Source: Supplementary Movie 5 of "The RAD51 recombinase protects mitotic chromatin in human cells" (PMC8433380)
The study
The authors use synchronised human cell lines to ask whether RAD51 has a role in mitosis when DNA replication is incomplete, and how replication stress bears on progress through division.

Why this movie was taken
It is the example of a cell given replication stress in S phase, one of a set with and without this stress and with different drugs during mitosis. U2OS cells carry mCherry-tagged histone H2B (chromatin, red) and GFP-tagged lamin B1 (nuclear envelope, green). They were synchronised by double thymidine block, released into S phase with low-dose aphidicolin (0.4 µM, a DNA polymerase inhibitor), held at the G2/M boundary for 12 h with the CDK1 inhibitor RO3306, then released by washing it out. No other drug is listed for mitosis (presumably vehicle only). Single panel, confocal live imaging, one frame every 5 min; the printed clock runs from 0 to 135 min. Scale bar 5 µm.

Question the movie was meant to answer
How do the chromatin and nuclear envelope of a cell that had aphidicolin in S phase change over time after release, and when?

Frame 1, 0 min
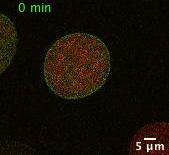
This U2OS nucleus stands at the threshold of mitosis, with its envelope still closed. Lamin B1 forms a continuous thin rim, the meshwork under the inner nuclear membrane, with some signal also inside the nucleus. H2B marks chromatin that fills the whole interior in denser clumps with paler gaps between them, some probably nucleoli. No separate chromosomes can be made out, so the cell is in late G2 or at most early prophase; the clumps could be early condensation or ordinary heterochromatin. The nucleus is about 27 µm across, fitting a cell held for hours in G2 with largely duplicated DNA.

Normally, cyclin B–CDK1 drives entry: condensins compact the chromosomes, and phosphorylation of lamins and nuclear pore proteins takes the envelope apart so that spindle microtubules can reach kinetochores. RO3306 blocked that kinase, and washing it out lets it act again. Low-dose aphidicolin slowed the replication forks in S phase, so this cell may be carrying stretches of unreplicated DNA, especially at late-replicating fragile sites, though neither marker shows them. The experiment asks how such a cell proceeds: when its chromatin condenses and its lamina opens, whether its chromosomes align and separate, and when envelopes re-form, against a background question of whether RAD51 acts on such DNA in mitosis.

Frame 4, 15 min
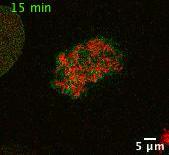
The cell has entered mitosis and is taking its nucleus apart, so CDK1 is evidently active again and the aphidicolin treatment did not stop entry. At 5 min the nucleus is still closed and little changed. By 10 min H2B has resolved into short, thick threads with clear gaps, which is prophase condensation, inside a lamin B1 rim that is thinner and flattened or dented along one side. Spindle microtubules and dynein pulling on the envelope could cause that dent, as known in other cells, but neither is labelled.

Breakdown most likely starts between 10 and 15 min: the smooth rim is gone, and the chromosomes have drawn into a ragged, brighter mass about 30 by 20 µm. This is prometaphase, probably with microtubules now gathering chromosomes, though no plate has formed. Lamin B1 has not yet dispersed: it still lies among and around the chromosomes, while the cytoplasm a few micrometres away is near background. The lamina has therefore collapsed before it spreads, probably because B-type lamins stay membrane-bound through their farnesyl anchor while the meshwork depolymerises.

One neighbour also condenses while another stays in interphase, so release is not perfectly synchronous.

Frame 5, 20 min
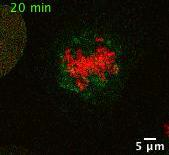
The chromosomes are congressing: within 5 min the loose prometaphase mass has shortened from about 30 to 23 µm, and most H2B now lies in a dense, brighter band across the cell's middle. The gaps between chromosomes have largely closed, which fits kinetochores being captured and moved toward the spindle equator by microtubule motors and dynamics, with further condensation probably helping. The band is still thick and ragged, with arms projecting from it, so this is mid-to-late prometaphase, not metaphase. One small H2B body sits apart on one side and a larger clump hangs off the other, probably chromosomes not yet aligned. Such stragglers are common at this stage; an acentric fragment from under-replicated DNA is possible, but one optical section cannot tell.

Lamin B1 has left the spaces between chromosomes and spread as a faint, patchy haze through a roughly round zone about 30 µm across, consistent with disassembled lamin, partly on membranes, dispersing into a rounding cell.

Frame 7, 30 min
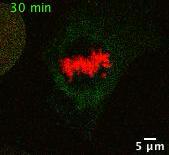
The spindle has gathered nearly all the chromosomes into a plate, so the cell is at late prometaphase or an imperfect metaphase about 15–20 min after its envelope opened. Most of this happened by 25 min, when H2B formed a dense bar about 22 µm long with a few chromosomes still off one end and along one side. The outliers seen at 20 min are no longer separate, which favours late alignment over lost fragments, though they could have left the optical section.

By 30 min the plate is kinked and looser-edged, with arms projecting and a small H2B body beside one end. Chromosomes probably still oscillate or await stable attachment. Sister chromatids have not separated; an active spindle checkpoint could explain this, but normal metaphase also takes time.

Lamin B1 now surrounds clear zones on both sides of the plate, marking the probable spindle, which is known to exclude membranes. Its haze also extends into tapered cytoplasm, so the cell is less rounded than I suggested.

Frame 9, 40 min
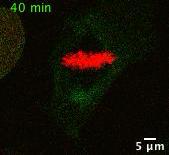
The spindle has completed the visible alignment: the cell now holds a straight, compact metaphase plate 25–30 min after its envelope opened. By 35 min the arms have drawn in and the small H2B body beside the plate is no longer separate, most simply because that chromosome congressed, though it may have left the optical section. By 40 min the kink has largely straightened, leaving a plate about 23 by 7–8 µm with a slight notch near one end. Balanced pulling on sister kinetochores probably does this.

Sister chromatids remain together, so anaphase has not begun. The checkpoint may still be active or only just satisfied; this timing alone does not show a delay. Good alignment also does not rule out under-replicated DNA, which can stay hidden until sisters separate.

Lamin B1 still surrounds the clear spindle zones and has gathered into a brighter patch beyond one of them, probably lamin-bearing membrane near a spindle pole. No lamin rim is re-forming on the chromatin.

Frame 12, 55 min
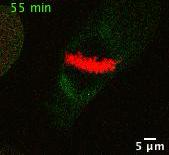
The spindle is holding and still adjusting its metaphase plate, with sister chromatids together 40–45 min after the envelope opened. At 45 min the H2B plate steps into two offset halves, although no chromosome lies apart from it. Uneven pulling on some chromosomes or a twist of the plate through the optical section could both produce this. By 55 min the plate is gently bowed, about 22 by 8 µm, and turned by roughly 13° from its 40 min position. The spindle has probably rotated, as cortical dynein pulling on astral microtubules is known to do. Part of the turn may follow the cell itself: its lamin B1-bearing cytoplasm narrows and elongates, from nearly twice to more than twice as long as wide, and its long axis swings about 7° the same way.

Lamin B1 beyond one pole has spread from a patch into a V-shaped cup around the clear spindle zone, probably membrane outlining the spindle, with no rim on chromatin.

Separase presumably remains inhibited, perhaps because a few kinetochores still signal to the checkpoint. This metaphase is becoming fairly long for U2OS, but linking that to under-replicated DNA needs the unstressed cells, and recovery from RO3306 could also contribute.

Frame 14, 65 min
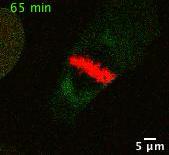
The spindle is turning its metaphase plate inside the cell while sister chromatids stay together, 50–55 min after the envelope opened. The H2B plate's tilt grows from roughly 10° to 18° at 60 min and about 23–25° at 65 min, so the small rotation noted earlier is a sustained one. The lamin B1-bearing cytoplasm keeps nearly the same elongated outline, which argues against the whole cell turning. The inferred spindle axis is moving closer to the cell's long axis, as in other animal cells where cortical dynein, guided by cell shape or adhesion, pulls on astral microtubules.

The plate bends into a step at 60 min and mostly straightens by 65 min, still about 21 µm long, with a short projection and a small gap near one end. Chromosomes are probably still shifting under uneven pulls.

Lamin B1 still cups one clear spindle zone and lies in a fainter patch beyond the other, with no rim on chromatin. Anaphase onset remains pending, but its cause is unresolved.

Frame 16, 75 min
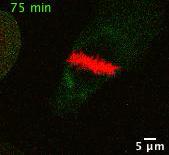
The spindle has ended its long turn and swung partly back, and it still holds sister chromatids together 60–65 min after the envelope opened. The H2B plate turned steadily one way until 65 min; its tilt now falls from about 24° to 21° at 70 min and 15° at 75 min, while the cell's long axis hardly changes. The spindle is therefore moving within the cell. Such a reversal could come from competing cortical pulls on astral microtubules, with neither side fully dominating.

At 70 min, chromosome arms or whole chromosomes bulge from both faces of the plate. By 75 min the bulges have mostly drawn back into a straighter plate about 21–22 µm long, with only fuzzy edges and pointed ends. This fits chromosomes oscillating on dynamic kinetochore microtubules, though movement through the optical section could contribute.

Lamin B1 keeps its bright patch beside one clear spindle zone, while the patch beyond the other has dimmed and moved outward; there is no rim on chromatin. Separase is presumably still restrained. The metaphase is increasingly prolonged, but whether replication stress, lingering checkpoint signalling or recovery from RO3306 is responsible remains open.

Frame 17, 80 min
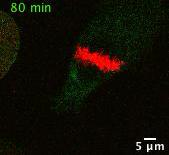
The spindle still holds sister chromatids together 65–70 min after the envelope opened, and its backward swing has stopped: the H2B plate keeps almost the same tilt as at 75 min. Instead, the plate has moved sideways by about 3 µm, and the brighter lamin B1 patch flanking the spindle has moved about as far in the same direction. The neighbouring nucleus does not follow, so this is not simple stage drift. Cortical pulling has probably shifted the spindle with its surrounding membrane, although cell movement could contribute.

The plate remains about 21 µm long, but its faces are lumpier, with a small projection at one end. This again fits chromosomes making small excursions under kinetochore forces; with no clear gap between two chromatin masses, it is not anaphase. The lamin B1 patch beside one pole stays as bright as before, whereas the one beyond the other pole can no longer be picked out, so that lamin-bearing membrane has dispersed or left the section. There is still no rim on chromatin. Separase is therefore presumably still inhibited, and the long metaphase remains unexplained.

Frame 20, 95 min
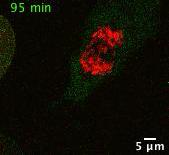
The cell has most likely entered anaphase between 90 and 95 min, 75–85 min after its envelope opened. Until 90 min the spindle still held one lumpy H2B plate; by 95 min two dense masses face each other across the former plate, centred about 13 µm apart along the inferred spindle axis. The APC/C has then presumably activated separase, which cuts cohesin so that microtubules can pull the sisters apart.

The separation does not look clean: H2B threads run along the sides between the masses, and a clump lies in the middle. These could be trailing arms, lagging chromosomes or bridges; incompletely replicated or still entangled sisters can cause bridges, but H2B cannot tell which. Threads along the sides can also appear in early anaphase without S-phase aphidicolin. A plate tipped to show its ring-shaped face could look like this too, since the whole figure is only about 24 µm long, little more than the plate was, so continued separation is the test.

The bright lamin B1 patch beside one pole fades between 80 and 90 min, leaving the lamin diffuse around the chromatin at 95 min, with no rim.

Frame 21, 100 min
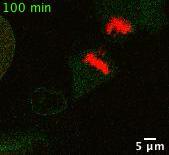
The cell is in anaphase, and its spindle has now clearly separated the sister chromatids. The two H2B masses have moved from about 13 to 17–18 µm apart across a dark midzone, so I can drop the tipped-plate alternative from 95 min. They are not yet parallel, but lie about 30° to each other. Kinetochore microtubule shortening and spindle elongation probably both contribute to the separation. Each set has compacted to about 11–13 µm across, against 21 µm for the plate, as chromosomes draw together near the poles.

Most threads that joined the masses are gone, which favours trailing arms or bridges that resolved. A faint lamin ring, from another cell's nucleus, has appeared nearby, so the focal plane has probably shifted and some threads could simply have left the section. A faint H2B body remains between the masses, near one set and close to where the central clump was. It may be a lagging chromosome, fragment or bridge remnant, and replication stress can produce these, but H2B cannot identify it.

Lamin B1 stays diffuse, mostly poleward, with no rim on the chromatin.

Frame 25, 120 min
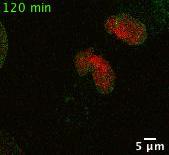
The cell is in telophase and building two daughter nuclei, so mitotic exit is proceeding 25–30 min after anaphase onset. The chromatin masses stay about 17 µm apart at 105–110 min, so most anaphase movement was over by 100 min. Lamin B1 begins to return early: at 105 min its signal over the still-compact chromatin is about twice its metaphase level and above the surrounding cytoplasm. By 110 min it edges the chromatin faintly, mainly on the outer and poleward sides, and by 115 min it outlines more of each nucleus as the cytoplasmic haze fades. Falling CDK1 activity and phosphatases presumably let membranes bind chromatin, pores form and lamins reassemble.

H2B spreads and dims from 110 min, fitting chromosome decondensation and nuclear growth, probably helped by import. The daughters now measure roughly 17–19 and 20 µm; one bends around a poleward notch, perhaps left by the spindle pole.

The body between the sets is no longer separate at 105 min, where a small bump on the nearer set may be what is left of it. Only weak H2B and lamin B1 specks lie in the midzone at 110 min, close to the limit of detection, and none at 115 min. The material probably joined a nucleus or left focus. No bridge or micronucleus shows here, which does not exclude ultrafine DNA bridges. Neither marker shows whether cytokinesis is complete.

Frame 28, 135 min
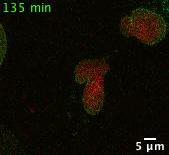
The two daughters are moving into early G1, enlarging their nuclei and drawing apart. The nuclear centres separate steadily from about 20 to 32 µm, long after anaphase chromosome movement ended, so this is probably the daughters respreading and crawling apart after cleavage, although cell boundaries are unlabelled. H2B becomes dimmer and more even while the lamin B1 rims become easier to follow, fitting continued decondensation and growth by nuclear import.

The nuclei take shape differently. The farther daughter rounds up, keeping one small lobe. The other deepens its notch and by 135 min has two lobes about 23 µm long joined by a narrower waist, with a corner pointing toward its sister. From that corner a faint lamin B1 trail leads to a weak speck lying about 5 µm from the nucleus at 130 min and 6–7 µm at 135 min. This could be lamin on a thin chromatin bridge that tugs the corner, or midbody material, since lamin B has been reported at midbodies (PMC5008010). The trail does not reach the sister, and no continuous H2B strand or clear micronucleus shows. Cytoskeletal forces on a soft new lamina, or an uneven mitotic exit, could also shape the nucleus.

This stressed cell therefore divided, with roughly 80 min from envelope breakdown to anaphase. An unstressed companion cell took about 25–35 min, which fits a delay from replication stress, but one cell of each cannot establish it.

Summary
CDK1 drives the cell into mitosis by condensing chromatin and dismantling the lamina; the spindle aligns sister chromatids, separase frees them, and falling CDK1 activity lets nuclei rebuild. Neither CDK1 nor separase is labelled, so their roles come from other work. After RO3306 washout, this aphidicolin-treated U2OS cell condensed its chromatin by 10 min and opened its envelope between 10 and 15 min, with lamin B1 spreading into the cytoplasm from 20 min. Its chromosomes congressed from 20 min and formed a nearly complete plate by 30–40 min. The plate then persisted for about 50 min, stepping, bulging and turning, while the cell stayed elongated and lamin B1 skirted the clear spindle zones. Anaphase most likely began between 90 and 95 min with untidy H2B between the separating masses, and was unmistakable at 100 min. Lamin B1 rose over the chromatin by 105 min, edged it from 110 min and outlined more of each nucleus by 115–120 min as H2B spread and dimmed. By 135 min two misshapen daughter nuclei lay about 32 µm apart, probably in early G1.

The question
The movie answers the descriptive question clearly for this one cell, within its 5 min sampling. Chromatin condenses by 10 min, the envelope opens by 15 min, a plate forms by 30–40 min, sisters separate between 90 and 95 min (confirmed at 100 min), and lamin B1 returns from 105–110 min. Envelope breakdown to anaphase takes 75–85 min, mostly spent with a plate already formed. The unstressed companion cell took about 25–35 min, whereas lamin B1 returned within about 10 min of clear separation in both, so the extra time lies before anaphase rather than in exit. A stressed cell given AZ3146, which inhibits the checkpoint kinase Mps1, had parted its chromosomes by 20 min with H2B strung between them, so checkpoint signalling probably holds the stressed plate. These are single example cells, so a general effect needs the counts. This movie cannot test RAD51's role or show under-replicated DNA, because neither is labelled; the stressed cell given the RAD51 inhibitor B02 held its plate beyond 100 min and did not divide cleanly.

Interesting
First, H2B threads and a central body lay between the separating sisters at 95 min, and a faint body remained at 100 min. At 130–135 min a faint lamin B1 trail pointed from one daughter toward the other. These could be a lagging chromosome, fragment or resolving bridge, and the trail could be midbody material. I am moderately sure the early material is real, less sure of the trail, and unsure of their identity. Z-stacks with centromere, PICH, FANCD2 and midbody markers would distinguish these.

Second, the daughter nuclei took unequal shapes, one becoming deeply two-lobed by 135 min. A thin bridge, uneven lamina assembly or cytoskeletal squeezing could cause this. The unstressed companion also made a deeply notched daughter nucleus, so the shape need not reflect replication stress. Tracking many daughters with BAF, LAP2β and 53BP1, plus actin or microtubule perturbation, would help.

Third, the plate turned one way by roughly 35° between 30 and 65 min, swung back about 10° by 75 min, then held its angle until 90 min. The cell outline turned less, so much of this is the spindle moving within the cell. Unbalanced cortical dynein pulling is possible. I am fairly sure of the turn, but unsure of its cause or any link to stress. Labelled spindle poles and LGN or dynein depletion, with and without aphidicolin, would test it.

